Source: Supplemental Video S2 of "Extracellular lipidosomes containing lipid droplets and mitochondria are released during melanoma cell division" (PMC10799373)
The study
The authors work with FEMX-I cells, an aggressive human melanoma line derived from a lymph node metastasis. They use electron microscopy, fluorescence labelling and live imaging to study cell shape, lipid droplets, mitochondria and the extracellular vesicles these cells may make.

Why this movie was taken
It is part of the basic live description of lipid droplets in FEMX-I cells; the caption names no knockdown or drug treatment. Cells were grown on fibronectin-coated glass-bottom dishes and incubated for 2 h with LipidSpot 610, a dye that accumulates in lipid droplets (shown in red), before filming. The single panel overlays the red signal on a grey phase-contrast image. Widefield microscope, 20x objective, 37 °C, 5% CO2. The clock at top right is in minutes and runs from 0' to 268' over 135 frames, about 2 min per frame. Scale bar 10 µm.

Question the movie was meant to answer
Where are the lipid droplets in living cells, and does their position change over time as the cells move or change shape?

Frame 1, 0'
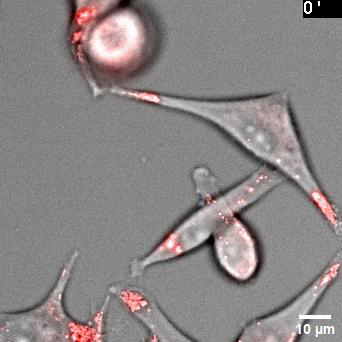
FEMX-I melanoma cells cling to fibronectin, most likely through integrins, and stretch into spindles and triangles whose shape depends on actin pulling against adhesions and on microtubules running along the extensions. Inside them, LipidSpot 610 marks lipid droplets, stores of neutral lipid wrapped in a phospholipid monolayer. In other cells, droplets bud from the ER, move both ways along microtubules and supply fatty acids to mitochondria and membranes (PMC4446796). The movie asks whether droplet position is stable or is remade as the cells move and change shape.

At the start the droplets are already polarised. The large triangular cell packs most of its droplets into two opposite extensions, just short of the thin tips, leaving its broad body nearly empty; neighbouring spindles also hold clusters in their processes. This suggests active transport or trapping in narrow cytoplasm, though a still frame cannot separate them. The central spindle differs, with one large cluster toward one end and scattered droplets toward the other. An oval, raised cell seems to cross it, with droplets near the crossing and a thin ruffled protrusion on the far side, probably its own. The phase-bright round cell is weakly attached, perhaps entering mitosis or dying; its diffuse signal is probably out-of-focus light. Beside it, sharply focused droplets line a thin, flat process that ends in a small foot, either a neighbour's or the round cell's own remaining anchor.

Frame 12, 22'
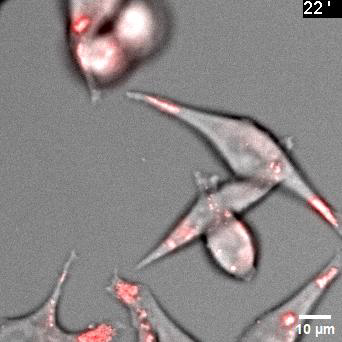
The round cell was in mitosis, not dying: it elongates by 2', furrows at 4' and is two lobes by 6', presumably as an actomyosin ring closes, and both remain rounded at 22'. Blurred LipidSpot signal in the lobes suggests both inherit lipid, but they are too far out of focus to count droplets.

The triangular cell becomes a spindle. It first pulls in its thinner tip, then loses its broad corner mostly after 14', as expected when adhesions release under contraction. The droplet cluster behind the retracting tip moves inward about 6 µm with it, while the opposite cluster barely shifts, so droplets keep their place within each extension.

The central spindle's scattered droplets behave differently, gathering by 18' at its end beneath or over the triangular cell. This convergence along an existing process favours microtubule transport, although crowding as that end shortens could contribute. A small ruffle appears beyond the triangular cell's edge in line with them, so the spindle's own tip probably passes right across its neighbour. The oval cell's droplets stay around its narrow crossing while its far protrusion ruffles and shrinks.

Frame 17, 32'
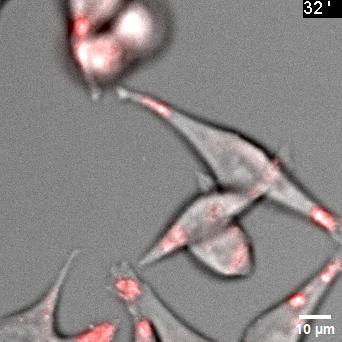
The droplets are being redistributed even where cell outlines change little. In the lower-left cell, droplets in the slender process disappear from its shaft by about 28', leaving signal near the base although the process stays extended. The outer group shifts inward by several micrometres before it fades, which suggests inward transport, probably by dynein, though dispersal or slight defocus could contribute. The lower-right cell shows the opposite direction: a bright cluster advances about 6 µm toward the tip.

The central spindle's compact cluster loosens from 26' and spreads along its overlapping end, so gathering there was reversible. Some droplets reach the triangular cell's far edge, beside the small ruffle, which supports that ruffle being the spindle's own tip. The oval cell likewise gathers its crossing droplets into a tighter group.

The formerly triangular cell keeps both terminal stores as its upper tip and cluster advance about 2 µm, so retention coexists with movement. The daughters remain rounded.

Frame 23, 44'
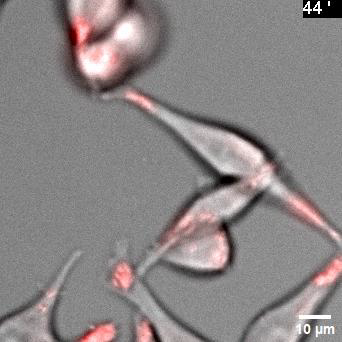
The droplet stores now move with the cells that carry them. The formerly triangular cell shifts lengthwise: its upper tip reaches the base of the daughters, and the cluster behind it advances about 5 µm. Its opposite store is drawn toward the body and stretches out as that process thins, as expected if the trailing cytoplasm is being pulled forward by contraction.

The lower-right cell shows movement within a cell instead. Its inner cluster travels about 10 µm along an extension that barely changes and joins the store near the tip, which favours outward, kinesin-type transport, though no motor is visible here.

The central spindle's overlapping tip draws back and its ruffle fades, leaving droplets regrouped at the overlap; its opposite process narrows as droplets there string out toward the body. The oval cell's free lobe pulls in a corner and rounds up, keeping droplets along its rim. The daughters have not spread.

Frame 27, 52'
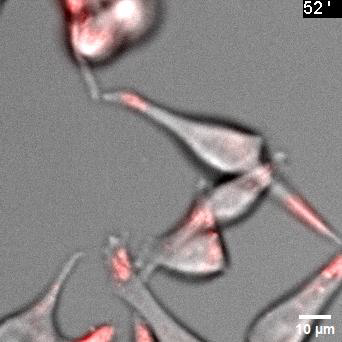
The daughters lift away from a process that stays anchored to the substrate. As their rounded bodies shift about 7 µm, mostly after 46', they uncover the thin process that has ended in a small foot beside them since 0', now close to the neighbour's tip. It could be a retraction fibre that the dividing cell kept as an anchor, or a flat neighbour's process; contact with the triangular cell is possible. No droplets are resolved in it.

The formerly triangular cell keeps a slightly more compact upper store, while its opposite body end becomes blunt and a gap opens beside the droplet-rich process. The join may run beneath the spindle's tip, so ownership of that process is uncertain here.

The central spindle's strung-out droplets condense at the oval cell's crossing as its body shortens, consistent with inward transport or contraction; overlap obscures ownership. Its opposite tip resumes ruffling. The lower-middle cell's cluster elongates and advances about 3 µm behind a ruffling tip, whereas a few droplets in the lower-right cell spread back toward its body. Terminal stores therefore persist but exchange droplets.

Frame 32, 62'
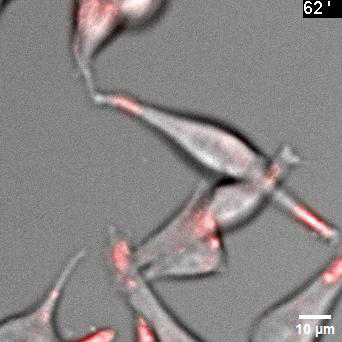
The nearer daughter is respreading toward the anchored process: from about 56' its rounded body tapers onto it, as if cytoplasm is flowing or being pulled toward that adhesion, while its sister stays round. LipidSpot signal reaches the tapering base, so lipid probably follows the spreading cytoplasm.

The formerly triangular cell's blunt end lengthens until the gap to the droplet-rich process closes. This makes the process probably its own, though the overlap still hides the join. The store there compacts near the retracting tip by 56', then re-extends as a narrow rod, probably moulded by the process's shape.

The spindle's tip pushes its ruffle past the overlap after 56', and droplets enter the neck just behind, but not the thin ruffle itself. At the crossing with the oval cell a broad fan with sparse droplets opens, continuous with the oval cell's edge and so probably its own, while the main store stays at the crossing. Exchange runs both ways: a few droplets leave the lower-middle cell's tip cluster toward its body, others re-enter the base of the lower-left process, and the lower-right cell's regather near its tip.

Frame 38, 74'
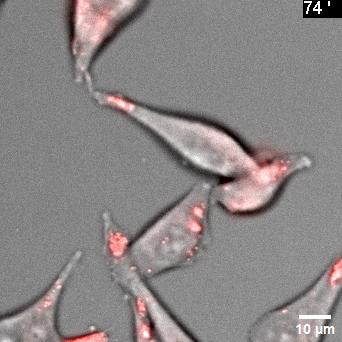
Two cells let go within this interval, showing which stores belong to them. From 62' to 64' the central spindle's end pulls off the oval cell and rounds into a lobe, as contraction would do once adhesion fails. Most of the crossing droplets stay behind with the oval cell and its fan. Some of that lipid had come along the spindle's lower process, so either part of the process was the oval cell's all along or the overlap hid a change of place; the frames do not tell. The droplets settle into two compact clumps, with small droplets along an edge that draws in after 70'.

Between 72' and 74' the droplet-rich process recoils about 20 µm, and lipid signal appears at the overlap, partly out of focus. The whole store moving with its process suggests a tensed tail whose adhesion broke, rather than motors carrying droplets. It probably belongs to the formerly triangular cell, though the overlap hides the join.

The nearer daughter keeps spreading, its broad taper advancing a few micrometres and ending in a small foot beside the anchored process, which shortens. The lower-middle cell extends its tip while its cluster stays compact behind it.

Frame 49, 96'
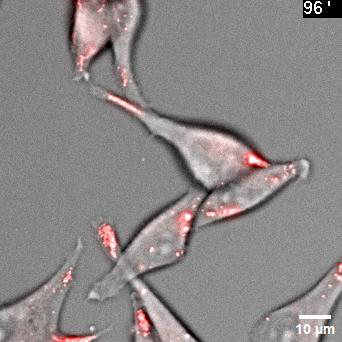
The daughters are resuming interphase shape and have inherited droplets, now resolvable as they flatten and focus sharpens. Beside the first, a new process, probably the sister's, appears at about 78' with a spiky tip. Droplets are already at its base by 82', then form a file behind the tip as it reaches the formerly triangular cell's process by 92'. A terminal store can thus be built within minutes of outgrowth, probably by microtubule transport or carried by cytoplasmic flow.

The formerly triangular cell keeps the recoiled lipid as a compact cluster at its blunt end, confirming that the lost tail was its own. The cell regains a corner by 96', while its upper store stretches into a narrow rod, moulded by the thinning process. The central spindle respreads to meet the oval cell, with droplets lining one edge and its tip.

The oval cell probably owns the protrusion that starts as spikes across the lower-middle cell's shaft and widens into a lamella. It remains droplet-free while the main store stays at the opposite edge, so protrusion does not itself recruit droplets.

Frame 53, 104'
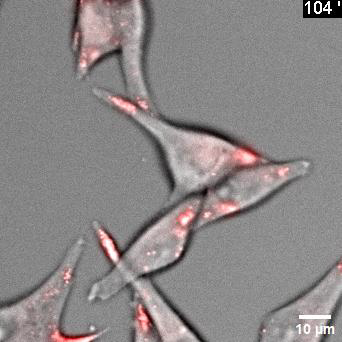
The sister daughter is filling its new process from the tip. Its droplet group travels about 10 µm outward, most of it by 100', and settles against the formerly triangular cell's process, leaving the shaft nearly empty. The process lengthens and shifts much less, so drift with the cytoplasm alone fits poorly; outward, probably kinesin-driven transport followed by retention near the tip fits better.

The formerly triangular cell regains its triangle as a corner spreads about 10 µm along the oval cell's edge, presumably by actin-driven protrusion and new adhesion. Its large stores do not follow: the new corner stays almost droplet-free. The upper rod shortens and thickens by 100' as its body-side end withdraws toward a nearly fixed tip, so droplet movement, and not only moulding by the process, sets its shape. The opposite store stretches, then regathers.

The lower-middle cell's tip narrows, and its store becomes a slimmer rod, here consistent with moulding. The oval cell's lamella ruffles without advancing and remains droplet-free.

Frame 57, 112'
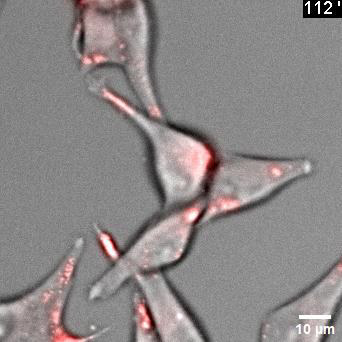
The triangular cell is pulling in its rear. Its droplet-rich corner slides back about 14 µm off the central spindle, fastest at first, and rounds into a blunt, thicker edge, as contraction would do once adhesions yield. The store rides back with it, then flattens along the edge by 112', partly out of focus. This is bulk carriage by the cytoplasm, not transport along a track. The two other corners hold, and the upper tip opens a small droplet-free fan toward the daughters after 108'. The rod behind it lengthens as its process thins, so moulding matters again.

Active redistribution is clearer in the lower-left cell: signal leaves its thin curved tail while droplets string up the neighbouring process, suggesting traffic between two stores, probably along microtubules.

The sister's terminal group keeps its place as her tip slides about 4 µm along the triangular cell, supporting retention. The first daughter withdraws a corner, gathering droplets along that edge. The oval cell's droplet-free lamella narrows.

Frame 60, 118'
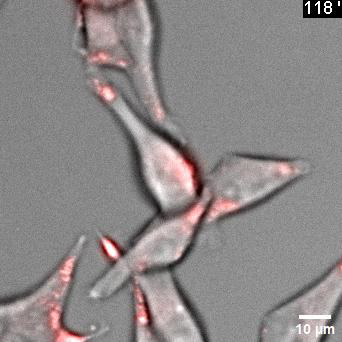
The triangular cell keeps folding in its rear, and its two stores move in opposite ways. Its released corner slides a further 9 µm or so along the boundary with the central spindle, leaving a teardrop-shaped body; lipid stays along that contracting edge, consistent with carriage by the cortex and cytoplasm. In the upper process the inner end of the rod travels about 7 µm outward, and droplets enter the formerly empty fan by 116'. The neck behind them persists but empties, which favours outward microtubule transport and retention near the tip over moulding.

Neighbours reach into the vacated space. The sister extends a thin, droplet-free sheet along the triangular cell by 118', while her terminal group loosens at 114' and regathers behind it. The oval cell pushes out a narrow tip, and its compact store spreads into the base. The central spindle's small group moves about 3 µm tipward. Protrusion thus leads, and droplets follow only partway.

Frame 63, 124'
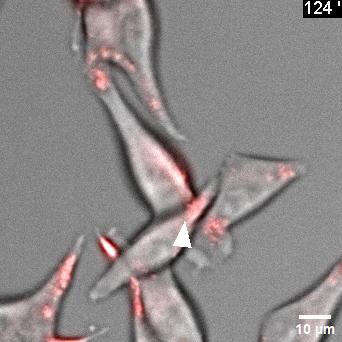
The oval cell is now supplying its new protrusion with lipid. Its narrow tip pushes about 3 µm further between its two neighbours, and droplets that lay across the broad base condense into a rod inside it, leaving the tip clear. Microtubule transport could do this, though squeezing by the narrowing process may help. At the rod's inner end (arrowhead) the triangular cell's lipid-lined edge abuts it, so the marked droplets could belong to either cell.

The central spindle prepares a new front in parallel. Its main store moves about 7 µm into the lower corner and rounds up by 124', while a thin fan, probably its own, spreads beyond from 120' and folds into ruffles. The droplets stop at its base, as expected if dense lamellar actin excludes them, so lipid again follows protrusion without entering the leading sheet.

The triangular cell's upper store advances about 4 µm and compacts as its neck fills out, while its rear lipid stretches along the edge. The sister's sheet narrows to a spike and her droplets retreat about 4 µm, so retention near the tip is reversible.

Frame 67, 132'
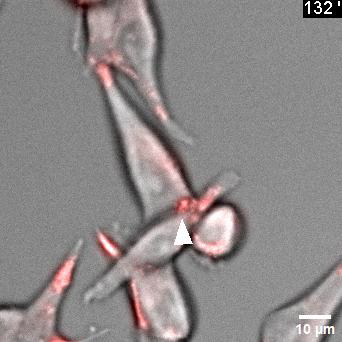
The central spindle abruptly loses its hold on the substrate. Between 126' and 128' its far corners recoil by nearly 20 µm and the body balls up, bright in phase, as a tensed cell would when adhesions fail. Mitotic rounding remains possible, but is usually slower. Its droplets end in an arc along the lower edge, where the main store already lay, so they seem carried by collapse rather than transported. The ruffled fan crumples and nearly vanishes by 132', so the front begun at 120' did not last.

The oval cell's clear tip now reaches into the vacated space, though part may have been hidden under the spindle. From 128' to 132' droplets fill the shaft behind it. The marked cluster (arrowhead) becomes distinct beside this shaft, in the lower corner of the triangular cell and at the end of its lipid-lined edge, so it is probably the triangular cell's store gathered into that corner rather than the oval cell's.

The sister's tip lengthens and her droplets return about 3 µm outward, reversing their retreat. The lower-middle cell's far end draws in and rounds.

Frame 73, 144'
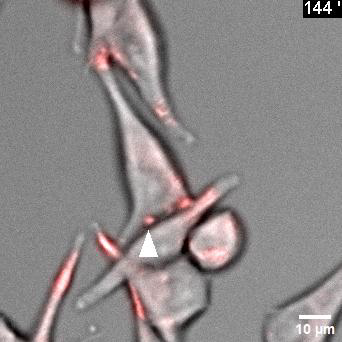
The triangular cell splits one lipid store and sends part of it across its base. The marked cluster holds until about 136', stretches along the edge, then divides. One group remains in the corner while a smaller one (arrowhead) ends about 12 µm away, nearer a thin corner the cell is extending beside the oval cell. Selective departure fits microtubule transport better than bulk flow, though the extending corner may help pull it. The oval cell's rod stays separate throughout, which supports the cluster being the triangular cell's own.

The triangular cell's upper droplets also compact at the tip, leaving a thin, nearly empty neck. The lower-left cell instead withdraws its broad base, and its store lengthens with the narrowing process, consistent with moulding.

The central spindle remains rounded, its lipid arc turning into an inner band; lasting rounding keeps mitosis possible, but no division is visible. The lower-middle cell's rounded end spreads sideways while its terminal rod, across the oval cell's base, barely moves.

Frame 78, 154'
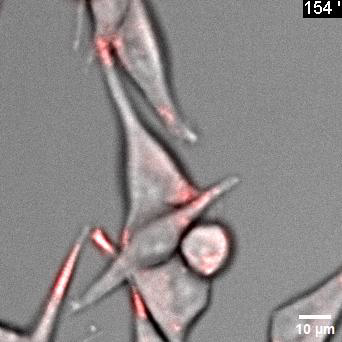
The triangular cell completes the delivery: the marked droplets travel a further 8 µm or so across its base, mostly by 148', briefly spreading into a short string, then settle in the new thin corner beside the oval cell. Because the group crosses the base while the other store stays and condenses in the opposite corner, directed microtubule transport followed by trapping fits better than bulk flow. This corner, formed before lipid reached it, acquires a terminal store, unlike the droplet-free corner seen earlier.

The same cell's upper store shifts about 3 µm toward the daughters as its neck thins. Droplets along the neighbouring daughter's edge gather opposite it; transfer between the cells is not shown.

The oval cell's rod slims with its narrowing process and leaves a group at the base, consistent with moulding plus some inward movement. The central spindle becomes a smoother sphere, its lipid shifting to one side; it remains undivided. The sister's droplets spread tipward, then regroup, with little net displacement.

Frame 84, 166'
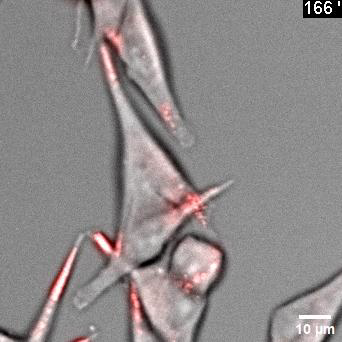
The central spindle is recovering from detachment. It stays a bright, smooth sphere until about 160', then dims in phase and turns polygonal as it flattens, presumably by rebuilding adhesions. It respreads as one cell with no cleavage visible, which makes mitosis unlikely and adhesion failure the better reading. Its lipid band resolves into separate droplets along the far edge and toward the lower margin; flattening probably brings them into focus rather than forming new ones.

At the triangular cell's far corner, droplets loosen and mix at the crossing with the oval cell's, whose own process thins and clears. A faint thin sheet spreads beyond the crossing from about 160', and by 164' a file of droplets enters it, reaching roughly 6 µm by 166'. Protrusion leads again, but overlap hides which cell owns it.

The delivered droplets move about 4 µm further into their thin corner by 158' and stay. The upper store instead extends about 6 µm inward, so terminal stores remain reversible.

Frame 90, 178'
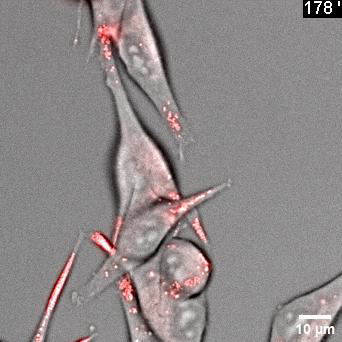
The triangular and oval cells sort out their mixed stores at the crossing. Droplets stream along the thin sheet, mostly between 168' and 174', and condense into a rod near its tip roughly 8-10 µm out, leaving an almost clear neck behind. This separation favours outward microtubule transport and trapping over bulk flow. The sheet seems to emerge from beneath the oval cell's process, so it is probably the triangular cell's. The oval cell's own droplets refill that process outward, reversing its clearing.

The oval cell's opposite lamella, droplet-free for over an hour, shows a few scattered droplets from about 172'. Exclusion there may not be permanent, but focus sharpens over the same minutes and the lower-middle cell's shaft crosses here, so they may be newly resolved or its neighbour's. The triangular cell's upper rod likewise resolves into separate droplets, with a thinner inner end and more lipid outward.

The central spindle loses its corners and rounds again, so recovery has stalled. Nucleolus-like bodies suggest an intact interphase nucleus, further weakening mitosis. Its lipid stays peripheral. The sister's tip thins to a spike while her droplets advance only about 2-3 µm.

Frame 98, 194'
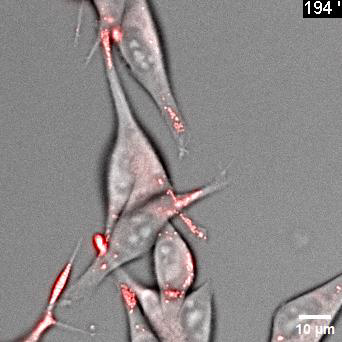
The central spindle resumes its recovery: after 184' it tapers at the end facing the oval cell and is an elongated, undivided cell by 194', so adhesion failure remains the better reading. Its lipid lines one edge and packs into the narrowing opposite end, following body shape.

The triangular cell's terminal stores are again reversible. Its sheet beyond the crossing draws in with its rod by 186-188', then extends again to about its former reach, droplets filing into it by 194'. Droplets now also trail back toward the triangular cell's body, supporting its ownership. In its other corner, droplets leave the shaft toward the tip by 184' while that shaft widens, favouring outward transport over squeezing; a few reappear by 194'. There they blend with the bright terminal rod of the lower-middle cell, which has lain across this tip since it formed and now tilts upright and rounds up.

The lower-left cell condenses a store over 25 µm long to about 14 µm beside a nearly fixed tip, emptying the shaft. A second lipid-rich node appears by 190', trailing a thin fibre toward the neighbouring process's former tip: probably a recoiled process that carried its droplets in bulk.

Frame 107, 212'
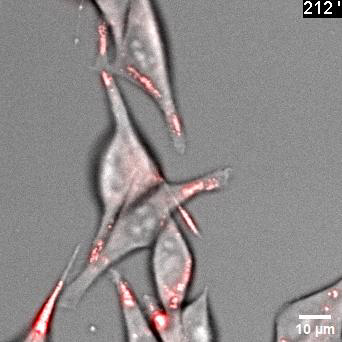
Another tensed process lets go and again carries its lipid in bulk. The lower-middle cell's terminal store, held across the oval cell's base for well over an hour, draws into a strand at 198-200' and by 206' is a clump against its own body, about 25 µm away. This leaves the triangular cell's own process there in view: its droplets form a file, then compact near its tip by 212', favouring outward transport.

At the triangular cell's upper end a thin sheet from the daughters spreads across its process from about 200', and the long store parts on either side of the crossing, as if the contact pinches droplets out. The adjacent clump elongates along the sister's inner edge, mostly from 204' to 212'; directed transport is likely, but overlap hides its starting cell.

A retraction fibre beside the daughters breaks into two beads by 200'. As the fibre fades, the end bead stays fixed without lipid signal, while the other, faintly LipidSpot-positive, slides about 4 µm toward the cells. They resemble migrasomes, which form as local swellings of such fibres (PMC9950420), but no marker shows it.

Beyond the crossing, the triangular cell's process thins to a needle and its store becomes a slim rod, consistent with moulding. The oval cell's droplets advance about 5 µm.

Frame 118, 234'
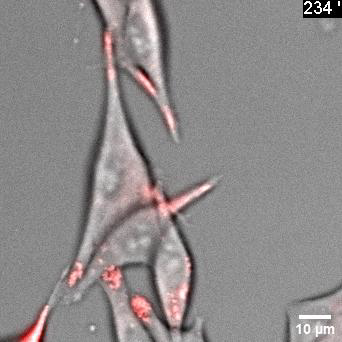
The triangular cell abandons its process beyond the crossing and gathers that lipid back. The needle briefly reopens at 220' as a clear sheet, with its rod loosening into separate droplets behind it, then narrows from 224' and is almost gone by 234'. The store ends about 11 µm back at the crossing, probably drawn in by retraction, though dynein could contribute. Meanwhile the cell stretches lengthwise: its opposite process widens and lengthens, and that compact store travels about 9 µm with the advancing end.

Shape and packing change together elsewhere. The oval cell's process thins and its droplets become a slim rod, while in the cell alongside the lower-middle one the tip broadens and its rod rounds into a ball, supporting moulding. The lower-middle cell's recoiled clump also re-advances about 7 µm and rounds up, so recoil did not fix it in place.

At the triangular cell's upper end, the two groups merge into a continuous strand by 234', as expected if both lie in one process and only a crossing contact had parted them.

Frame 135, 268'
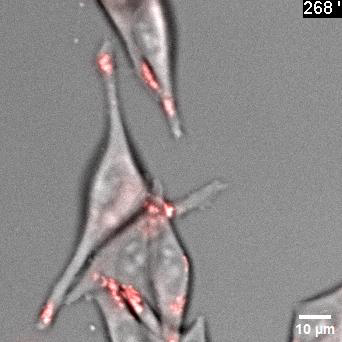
The oval cell empties a process that it keeps extended. Its rod of droplets withdraws from the tip inward, mostly by 252', while the tip hardly moves, and the cleared process then widens into a thin sheet. Dynein-type transport therefore fits better than retraction or squeezing. The lipid mixes at the crossing, where ownership is again unclear; from about 246' part of it occupies a short rounded protrusion just beyond, which is gone by 268' with bright lipid back at the crossing.

The triangular cell does the opposite below: as the lower-left cell withdraws with its store by 246', the process advances into the vacated space. Its droplets travel about 15 µm, stretch into a rod, then compact near the new tip. At its upper end, the strand is interrupted where a thin process from beside the sister crosses it, but once that contact goes, by 268', all the lipid forms one ball behind a free tip, so both groups were probably its own.

The oval cell spreads to close the gap beneath it, and the neighbouring ball-shaped stores elongate, probably moulded. Droplet position is thus persistently polarised but repeatedly remade.

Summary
FEMX-I cells keep most of their lipid droplets in compact stores just behind the tips of their extensions, and rebuild these stores as the cells change shape. At 0' the triangular cell holds opposite terminal stores and a nearly empty body. When tensed processes recoil (the triangular cell's at 72-74', the lower-middle cell's at about 198-206'), their droplets move in bulk, and during collapse of the central spindle (126-128') they are also carried along. That cell respreads undivided by 194'. Thinning processes mould stores into rods. Other movements are selective: the lower-right cell's droplets travel outward at 22-44', part of the triangular cell's store crosses its base at 132-154', and the oval cell clears a still-extended process at 234-268'. A dividing cell cleaves by 6', and one daughter fills a new process at 82-104'. Protrusion usually precedes droplet entry. Position therefore probably reflects microtubule transport, local retention and cell mechanics acting together, although motors and tracks are unlabelled.

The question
Droplets lie mainly near the ends of extensions, often along one edge in rounded cells, and rarely in thin leading sheets. Their position changes over minutes, both with cell shape and independently of it. The movie answers both parts clearly for these few cells: 0' and 268' show the persistent polarity, 72-74' bulk carriage, 100-112' a corner that spreads and retracts without gaining a store of its own, and 132-154' and 234-268' redistribution within cells. Another movie of the study (S10) shows a clone –/5 cell of the same line that keeps its droplets around the nucleus despite long, thin processes, so having an extension is not enough to concentrate them there. The movie answers only partly how droplets move, because overlap hides ownership, focus varies, and two-minute widefield sampling cannot track single droplets or separate motors from flow.

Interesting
1. The triangular cell sends part of one store to a corner it has already begun to extend (132-154'). This could mean that established corners offer tracks or traps. Confidence is high for the movement, moderate for transport. Faster imaging with labelled microtubules, plus nocodazole or kinesin inhibition, would test it.

2. The oval cell draws droplets inward while its process stays extended and widens (234-268'), so stores are not needed to hold an extension out, at least briefly. Motor bias may have switched, or an anchor been lost. Confidence is moderate, given overlap at the crossing. Dynein inhibition, with mitochondrial and ER labels, could separate these and show whether stores follow local fuel demand.

3. A retraction fibre beside the daughters breaks into two beads by 200', and both are left on the substrate as it fades, still there at 268'. The end bead carries no lipid signal and the other only a faint one, so these look more like migrasomes, which arise as swellings of retraction fibres (PMC9950420), than released droplet stores. Confidence is high that beads are left, low for their identity. Membrane and tetraspanin-4 labelling with correlative electron microscopy would distinguish them and test for lipid cargo.

